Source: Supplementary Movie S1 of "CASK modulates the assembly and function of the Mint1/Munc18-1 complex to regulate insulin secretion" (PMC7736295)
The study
The authors ask whether CASK, a protein known from vesicle release in neurons, has a role in insulin secretion. They use mouse islets and INS-1E cells, a rat pancreatic beta cell line, and test secretion, vesicle position and vesicle fusion.

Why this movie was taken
To image single release events by TIRF microscopy, which lights only a thin layer (about 90 nm) at the cell base. Left panel ("si Con"): INS-1E cells with non-silencing control siRNA. Right panel ("si CASK"): INS-1E cells with siRNA against CASK. The cells themselves are not labelled. The zinc sensor FluoZin-3, which does not enter cells, is in the medium and brightens on binding zinc co-released with insulin. Background was subtracted; colours appear to code intensity (blue low, green to yellow higher). A basal period comes first; the label "Glucose" marks stimulation. The clock runs from 00:00 to 24:55 (apparently min:s, so about 5 s per frame). Kept at 37 °C. Scale bar 50 µm.

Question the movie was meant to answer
How do the number and brightness or size of release events compare between control and CASK-siRNA cells, before and during glucose?

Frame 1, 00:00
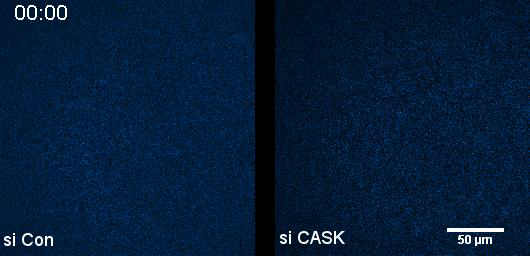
The beta cells in both dishes are at rest: no discrete FluoZin-3 flash stands out from the faint, grainy background, so no insulin granule is detectably emptying at the cell base at this instant. That is expected at basal glucose, where known beta cell physiology has open KATP channels holding the membrane hyperpolarised and calcium channels mostly shut. One frame cannot exclude rare spontaneous fusion, and the unlabelled cells themselves cannot be seen.

INS-1E cells store insulin crystallised with zinc in dense-core granules. When glucose is metabolised, a rising ATP/ADP ratio closes KATP channels, the cell depolarises, calcium enters, and SNARE proteins fuse docked granules with the plasma membrane. The contents dissolve in the near-neutral medium, and the freed zinc should light the sensor in the narrow space beneath the cell until it diffuses away. Each flash therefore reports release, not granule arrival.

CASK is a scaffold that, in neurons, links adhesion molecules, calcium channels and the Mint1–Munc18 fusion machinery. If it helps to anchor or prime granules here, its loss should make glucose-evoked flashes fewer; a change in their brightness or size would instead suggest altered cargo or pore opening. The slight difference in background between the dishes says nothing yet about secretion.

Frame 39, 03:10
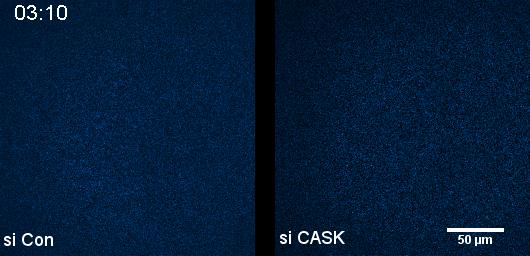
Both sets of beta cells are almost silent through the first three minutes, but the control cells do release once: at 03:00 a single FluoZin-3 spot about 4 µm wide appears beneath them, absent at 02:55 and gone by 03:05. That is how zinc leaving a granule should behave, so it is probably one spontaneous fusion. Such events are known to be rare but not absent in unstimulated INS-1 cells [PMC3699660]. The CASK-depleted cells show no comparable spot, only specks that change at random. Glucose has not yet been announced, so the quiet fits a secretory pathway held back by low calcium entry rather than one lacking granules, though neither calcium nor granules are visible here.

For the CASK question, one event against none is no difference. Losing CASK does not unleash obvious spontaneous release, which argues against its acting as a strong brake on fusion at rest. The control event does show that the sensor and the light layer can catch a fusion in this dish before stimulation, so the basal silence is not simply blindness. Brief or weak fusions could still fall between the five-second samples or below the noise.

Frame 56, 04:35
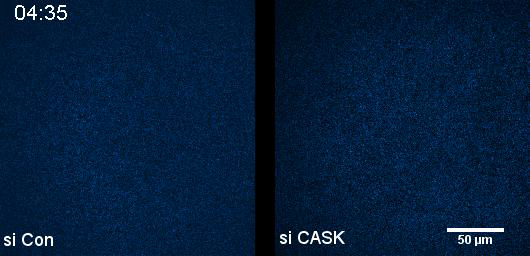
Beta cells in both dishes remain at rest between 03:10 and 04:35: no FluoZin-3 spot spreads and fades as zinc from a fusing granule should, with or without CASK. What does change is the light as a whole. From about 04:20 a diffuse glow climbs steadily across the CASK-depleted field, reaching about 10% above its resting level by 04:35, far beyond the ordinary flicker, and the control field begins to follow at 04:35, by about 2%. The glow has no point source and rises everywhere, so it is not granule release at cell bases.

A shared, dish-wide rise in both conditions points to a change in the bath: solution handling already under way, slightly more zinc or sensor in the lit layer, or focus drifting. A running background correction could also smear a later solution change back into this period. The printed label may therefore not mark the true start of the disturbance.

For the CASK question, both dishes still have near-zero release before stimulation. Whether CASK-depleted cells hold as many release-ready granules stays open, because docked granules that do not fuse are invisible to a sensor outside the cell.

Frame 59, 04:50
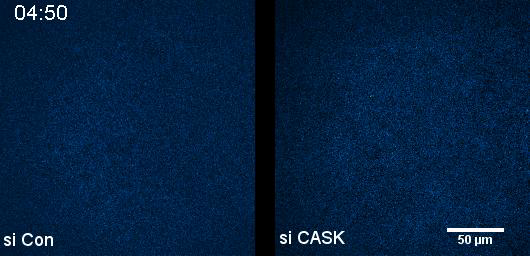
The beta cells in both dishes are still releasing nothing that can be confidently called granule fusion, and glucose has not yet been announced, but the bath around them keeps changing. The diffuse FluoZin-3 glow goes on climbing at a steady pace, to about 20% above rest over the CASK-depleted cells and about 7% over the controls by 04:50. It rises smoothly across whole fields, without sources, so it probably reflects solution handling or optics in both dishes rather than secretion.

The one candidate event is a pinpoint under the CASK-depleted cells at 04:50, absent five seconds earlier. It is about a micrometre across or less and barely above the grain, and similar faint specks come and go in the control dish. Zinc escaping a granule should probably form a wider cloud, because small ions and the dye diffuse micrometres within a fraction of a second. Noise is therefore the likelier source, though a weak spontaneous fusion, or one caught just as the pore opened, remains possible. Even if real, one event would fit rare basal release and would not show that losing CASK changes its rate.

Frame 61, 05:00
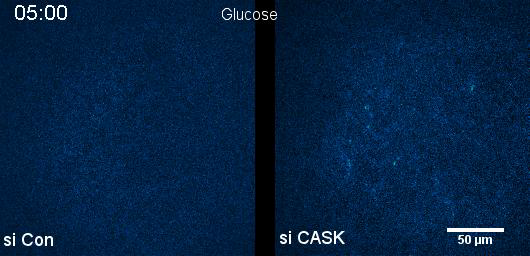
As glucose is announced at 05:00, the CASK-depleted cells show about half a dozen small FluoZin-3 spots, absent five seconds earlier, while the control cells show none. The spots are a few micrometres across or less and scattered over roughly 100 µm, so several cells are probably involved. The diffuse glow that has been climbing since before the label now stands about 30% above rest over the CASK-depleted cells and about 10% over the controls, so a disturbance of the bath or optics is under way in both dishes.

The spots could be granules releasing zinc, but glucose metabolism is an unlikely trigger so soon. In beta cells, uptake, ATP production, KATP closure and calcium entry usually take tens of seconds to minutes. Near-simultaneous onset across cells, on top of a rising glow, instead suggests a shared disturbance from adding solution: a slight shift of the cell bases or focus, which background subtraction would reveal as spots, trace zinc, or mechanically provoked fusion. The early glow makes it possible that the solution arrived somewhat before the label. Real fusion spots should fade and recur elsewhere, so this one frame does not show that losing CASK promotes secretion.

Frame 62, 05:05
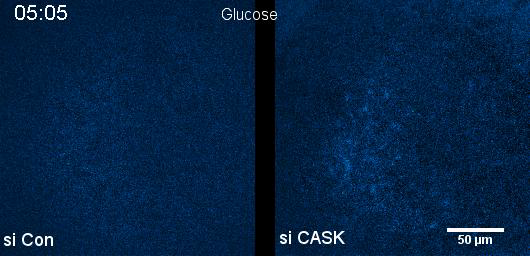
The CASK-depleted cells lose the sharp FluoZin-3 spots of five seconds ago and show a patchy, diffuse glow across one group of cells, while control cells stay silent. Fading is what zinc from a fused granule should do, so brief release at 05:00 remains possible. The new pattern fits secretion poorly, though: the patches span tens of micrometres without clear point sources, and nearby regions darken as the far corner brightens. Granule zinc can add sensor signal but cannot take it away, and a few granules' worth should be diluted within seconds.

More probably, adding the glucose solution shifted focus or the gap beneath the cells, so background subtraction now leaves traces of their bases. Trace zinc stirred in with the solution could contribute. This strengthens the disturbance reading of 05:00, and neither frame should count toward CASK's effect. Five seconds is also early for glucose metabolism to open calcium channels, so the controls' silence is no sign of failed secretion.

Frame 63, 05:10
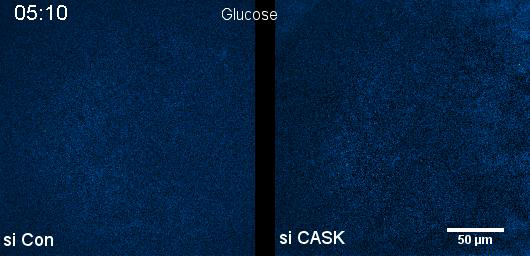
The CASK-depleted cells return to near silence. The patchy FluoZin-3 glow under the cell group has faded within five seconds, leaving mostly grain and no new spots that look like granule fusion. Sustained secretion would have kept adding fresh spots at new sites, so whatever lit these cells was a brief pulse around the addition. An uneven glow remains toward the far edge of the dish, mixed with darkened areas and without point sources. This fits solution or focus still settling better than zinc leaving granules, though a short burst of real release at 05:00 cannot be excluded.

Control cells show at most one faint smudge, several micrometres wide. That width would suit a small zinc cloud, but it is too close to the noise to count as fusion. Ten seconds after the label, glucose metabolism has probably not yet closed enough KATP channels to open calcium channels, so neither dish yet tests what CASK does for evoked release.

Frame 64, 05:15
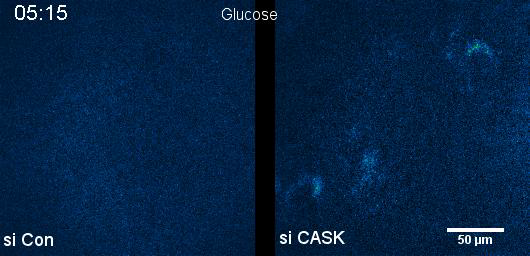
The CASK-depleted cells light up again in at least three separate places, now with the strongest FluoZin-3 signal so far, while control cells stay silent. This recurrence corrects my 05:10 reading of a single pulse that was settling. The brightest signal forms an arc about 25 µm long with several brighter points, and the other two are patches roughly 15–30 µm long.

These are cell-sized shapes, too large for one granule. The arc probably follows a cell margin, where several granules may have fused within five seconds, or where zinc released higher up drained into the space at the cell's edge. Unlike at 05:05, the signals are local, with no broad darkening to match, so real release is more plausible. A cell edge lifting or shifting could still let sensor in and draw the same crescent.

Fifteen seconds remains early for glucose metabolism. If this is release, CASK-depleted cells can still fuse granules; it does not show that they do so more than controls.

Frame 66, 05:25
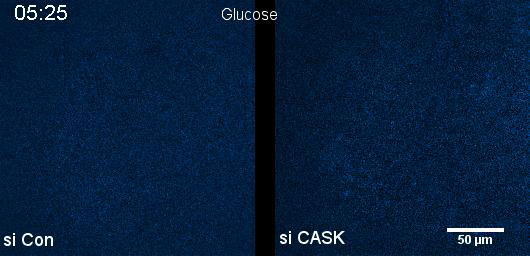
The CASK-depleted cells fall back to near silence within ten seconds, while control cells give no spots. The bright FluoZin-3 arc and the compact spot, both at probable cell margins, are gone by 05:20. The broader patch between them lingers, dimmer, as other faint patches appear elsewhere, and by 05:25 only weak traces remain.

At the same time the diffuse glow collapses in both dishes: the controls, about 14% above rest at 05:15, are nearly back to it by 05:25, and the CASK-depleted field loses more than half of its excess. A fall shared by both dishes and lacking any source marks a change in the bath or optics, probably the new solution settling. It also suggests that the two dishes were disturbed at about the same time, so a later difference in response is less easily blamed on when glucose arrived.

Rapid loss of the local signals is what dilution of granule zinc should produce, but it does not single out fusion. Free zinc and dye should cross 25 µm in about a second, so the lingering patch needs slow escape from beneath cells, further release, or a non-secretory source. This is a transient around the addition rather than sustained glucose-evoked secretion.

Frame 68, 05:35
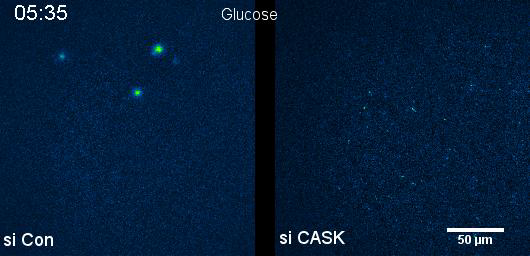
Control beta cells now show the clearest candidates for evoked insulin release so far. From silence at 05:25, they produce one bright FluoZin-3 spot and two dim smudges by 05:30, then two bright and two weaker spots by 05:35. Their bright cores and soft halos, several micrometres wide, suit zinc spreading from a small source, perhaps several granules fusing together. One bright spot recurs within about 3 µm, brighter and broader. Free zinc should disperse in under five seconds, so this probably means renewed release at a favoured site.

CASK-depleted cells show a small patch at 05:30, then scattered, mostly dim pinpoints at 05:35, much narrower than the control spots. Several sit within about 3 µm of the specks that appeared at 05:00, the patch exactly so, and the whole fine pattern matches without any shift. That fits fixed structures under the cells, exposed each time the bath or focus changes, better than fresh fusions at new places, though a few weak releases cannot be excluded.

The diffuse glow is now back to its resting level in both dishes. The contrast fits earlier release when CASK is present, but it rests on few events, and 35 seconds is still early for a glucose response.

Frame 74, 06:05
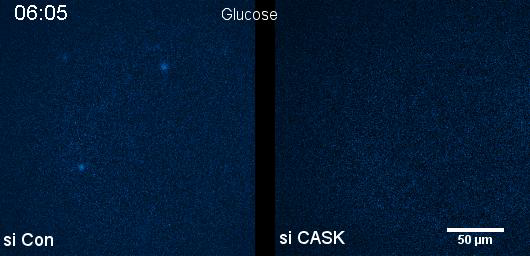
The control beta cells have now entered repeated, glucose-evoked release, while the CASK-depleted cells stay silent. From 05:40 to 06:05 control cells give new FluoZin-3 spots in every five-second sample. Most vanish by the next one, as zinc diluting after granule fusion should. At 35–65 s after the label, KATP closure and calcium entry are a plausible cause.

Release moves between groups of cells, suggesting bursts in neighbours, perhaps coupled electrically. The site active at 05:35 resolves into two spots about 6 µm apart at 05:40, others light up far away by 05:45, and 05:50 brings the strongest flash, about 10 µm wide, probably several granules fusing together. Weaker spots follow, and a few recur near earlier sites. Drifting fluorescent particles could mimic some events, though not easily such rapid turnover.

The CASK-depleted cells' pinpoints vanished by 05:40 without successors, favouring disturbance over fusion. Their silence now supports a need for CASK in evoked release, but delay, fewer cells or weaker attachment remain possible.

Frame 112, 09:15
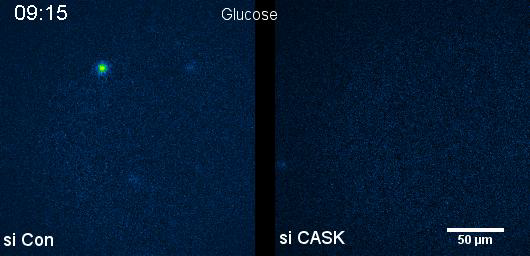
The control beta cells go through an early surge of glucose-evoked release, while the CASK-depleted cells miss most of it. Control FluoZin-3 spots come at about 50 per minute until almost 08:00, up to nine at once at 06:40, then slow to about 33 per minute by 08:00–08:55. Intense flashes occur throughout, including 06:55, 07:50, 08:40, 08:55 and 09:15. Two sites active at 07:10 fire again at 07:40 within about 3 µm, and one of 06:05 recurs at 07:10. Such repetition suggests favoured release sites, perhaps where granules meet calcium channels.

The CASK-depleted cells give no convincing spot from 05:40 to 07:40, while controls give about a hundred. They begin at 07:45–07:50, over two minutes after the controls, with strong flashes by 08:00, 08:05 and 08:45, and reach about 19 spots per minute. Calcium-triggered fusion and zinc loading therefore still work.

The early surge resembles first-phase secretion. In INS-1 cells the first four minutes are known to draw mostly on newly arriving granules, with few long-docked ones [PMC3699660], so CASK could help in recruitment, priming or coupling to calcium entry. A slower rise of ATP or calcium would delay release too, as would weaker glucose exchange in that dish, though both bath disturbances ended together.

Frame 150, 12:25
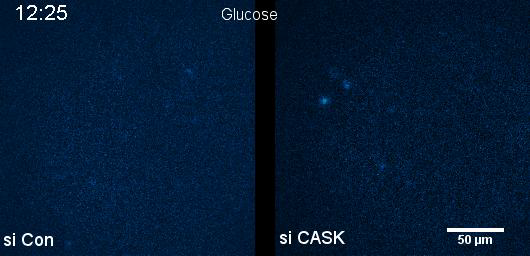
The two dishes now release equally often: between 09:20 and 12:25 the control beta cells give about 70 FluoZin-3 spots and the CASK-depleted cells about 75, with empty samples equally rare in both. The control surge has subsided and the CASK-depleted cells have caught up. The control dish is empty at 09:45, but flashes at 09:40 and 09:50 flank that moment, so it is a gap of seconds, no longer than chance spacing would give. Intense control flashes follow at 10:05, 10:30, 10:40, 11:55 and 12:20. One control site fires at 10:50, 11:20 and 11:55 within about 4 µm; another is faint at 09:15, intense at 11:55 and faint again at 12:25. The changing strength at one place suggests that different amounts of zinc are freed, or that the cloud is caught at different stages of dilution.

The CASK-depleted cells can also release strongly, at 10:00, 11:00, 11:50 and 11:55; the 10:00 flash rivals the strongest control flashes of this period. Intense flashes are still about half as frequent as in controls.

What losing CASK cost these cells is therefore mostly the early surge, and perhaps some of the strongest events, rather than the ability to sustain release. Granule docking and calcium remain unseen.

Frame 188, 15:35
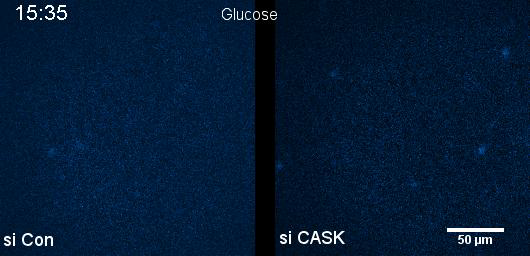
The two dishes release equally often, about 60 FluoZin-3 spots each between 12:30 and 15:35, but the control beta cells produce about four times as many intense flashes. These recur throughout: 12:40 and 12:45, 13:05, two at 13:30 about 120 µm apart, then 13:45, 14:05, 14:35, 14:45, 15:10 and 15:20. Each is gone or much weaker five seconds later, as diluting zinc should be. Such strong flashes probably mean more zinc freed at once, from larger granules or several fusing together.

The CASK-depleted cells mostly give dim spots, but they do produce strong ones at 13:20, 13:35, 13:40 and 15:00, about two thirds as bright as the 13:30 control pair. One site fires at 12:30, 13:30 and 15:35 within about 3 µm, so favoured sites survive without CASK. Their empty samples are more common, 11 of 38 against 4, so their spots are more bunched in time; single empty moments such as 15:05 need no special cause.

CASK may therefore help release many granules' worth of zinc at one site more than it permits fusion itself. Less zinc per granule, a wider gap beneath these cells, or a different display range for the two dishes could also make their flashes look weaker.

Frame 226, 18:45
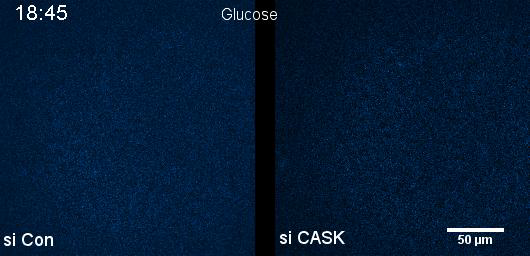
Release stays equally frequent in the two dishes, about 45 FluoZin-3 spots each between 15:40 and 18:45, but intense flashes are mainly the control cells' work, about 13 against 2. At 16:05 two strong control flashes appear about 190 µm apart, so probably in different cells. One of these sites fires strongly again at 17:10 and 17:50, within about 5 µm, so granules are probably still fusing in one small region, from a docked cluster or by fresh resupply. At 18:20 the control cells give their largest flash so far, about 20 µm wide with its halo and bright enough to saturate the display; five seconds later only a faint trace remains there. That is far more zinc than a typical event frees, so several granules may have fused together, although such compound fusion is reported to be uncommon in beta cells, about 2% of exocytosis [PMC11795275].

The CASK-depleted cells match the control rate with mostly dim spots, and flash strongly at 16:30 and 17:45 near one site that had been active earlier. Loss of CASK therefore leaves event frequency intact in this period and makes strong flashes rarer.

The empty sample at 18:45 in both dishes follows flashes 15 seconds before and is not by itself a sign of exhausted granules.

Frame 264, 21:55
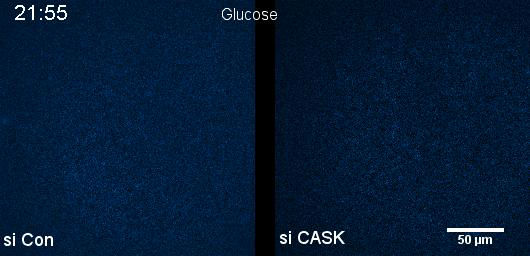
Both dishes keep releasing, the control beta cells somewhat more often and more strongly: about 50 FluoZin-3 spots against about 30 between 18:50 and 21:55, and about 11 intense flashes against 3. Control cells flash strongly at 18:55, are nearly silent for some 25 seconds from 19:05, then flash at 19:35 and 19:55, at two widely separated sites at 20:25, at 20:30, and again at 21:25 and 21:35. The 21:25 flash spans about 20 µm with its halo and saturates the display, probably reporting far more zinc than one granule usually frees. Such a flash this late means the releasable granules have not run out.

The CASK-depleted cells do not stop. They give strong flashes at 19:25, 20:40 and 21:30 and dim spots in between, although more of their spots are faint than before. The flashes at 19:25 and 21:30 come from sites that had fired earlier, so the same places keep working without CASK.

The modest gap in number could mean weaker refilling of docking sites without CASK, but with about 30 to 50 events per dish, from one field each, chance bunching, fading cell health or differing calcium activity could give it too.

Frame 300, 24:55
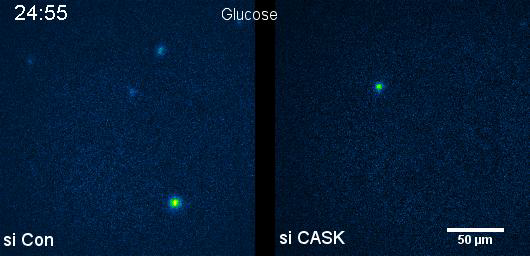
Control and CASK-depleted beta cells are both still releasing at the end, about 40 FluoZin-3 spots each between 22:00 and 24:55. The control cells now give some of their largest flashes: at 22:05, about 23 µm wide with its halo and the most saturated of the movie, at 23:05, 23:15 and 23:40, and at 24:20, 24:25, 24:50 and 24:55, spread over widely separated sites. Nearly twenty minutes after the glucose label, these cells can still free much zinc at one place within five seconds. One dim site of 24:25 fires again, slightly brighter, within about 3 µm at 24:55.

The CASK-depleted cells release as often, mostly dimly, with spots at 22:25 and 23:55 sharing one site within about 2 µm. They flash strongly at 22:05, 22:35 and 24:55, the last nearly as intense as the control flash of that moment, though narrower. Losing CASK therefore does not abolish strong release, but none of their flashes reaches the control size.

Over the whole response, CASK loss costs mainly the early surge and the largest flashes, while the later rate of events is much the same. CASK probably helps ready granules for prompt release or cluster their fusion, but docking, calcium and cell number are unseen.

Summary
INS-1E beta cells store insulin with zinc in granules. In known physiology, glucose metabolism closes KATP channels, calcium enters and granules fuse; here the freed zinc lights FluoZin-3 outside the cell. At basal glucose (00:00–04:55) release was nearly absent: one clear control spot at 03:00, none without CASK. From about 04:20 a diffuse glow rose in both dishes and collapsed to rest by 05:35, so the bath or optics changed in both. The specks, patches and arc of the CASK-depleted cells (05:00–05:35) belong to this period and are probably disturbance. Control cells began at 05:30 and surged to about 50 spots per minute until almost 08:00, then settled to about 17 per minute from 09:00. CASK-depleted cells gave none from 05:40 to 07:40, began at 07:45–07:50, and then ran at about 16 per minute from 09:00. Over nine in ten spots had nothing at the same place five seconds later, as diluting zinc should.

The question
The movie answers this for one field per dish. Before glucose, one event against none shows no difference. After glucose, CASK-depleted cells start over two minutes later and miss the early surge (about 100 control spots against none, 05:40–07:40). From 09:00 the event numbers are nearly equal (about 270 against 260). Strength differs more: from 09:00, controls give three to four times as many intense flashes (about 64 against 18), and the largest, about 20 µm wide or more (18:20, 22:05), are theirs alone. Strong release survives knockdown (10:00, 11:55, 17:45, 24:55). CASK loss therefore goes with a lost or delayed first phase and rarer strong flashes, not with a lower sustained rate. Cell number, calcium, knockdown and any difference in display range between the dishes are unknown.

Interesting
First, the missing surge. In INS-1 cells, first-phase release is carried mostly by newly arriving granules [PMC3699660], so CASK might help recruit or prime granules; a slower calcium rise is the main alternative. I am sure of the delay here, not of its cause. Image calcium and labelled granules together, and bypass metabolism with KCl.

Second, sites fire repeatedly in both dishes, one control site at 10:50, 11:20 and 11:55 and one CASK-depleted site at 12:30, 13:30 and 15:35. Repeats within 3 µm are about six times (control) and eleven times (CASK-depleted) more common than when sites are scattered by about a cell radius. Release hot spots therefore probably do not need CASK. Drifting particles are unlikely, because sites go dark between flashes. Label calcium channels to see what marks these sites.

Third, flash strength varies widely, even at one site (control 09:15, 11:55, 12:25). Several granules may fuse together, although compound fusion is reported as rare in beta cells [PMC11795275]; five-second sampling also catches different stages of dilution. I am fairly unsure. Image faster, with a granule-cargo pH reporter to count fusions. Apparent pauses, by contrast, need little explanation in controls: from 09:00 their empty samples are as common as random timing predicts.

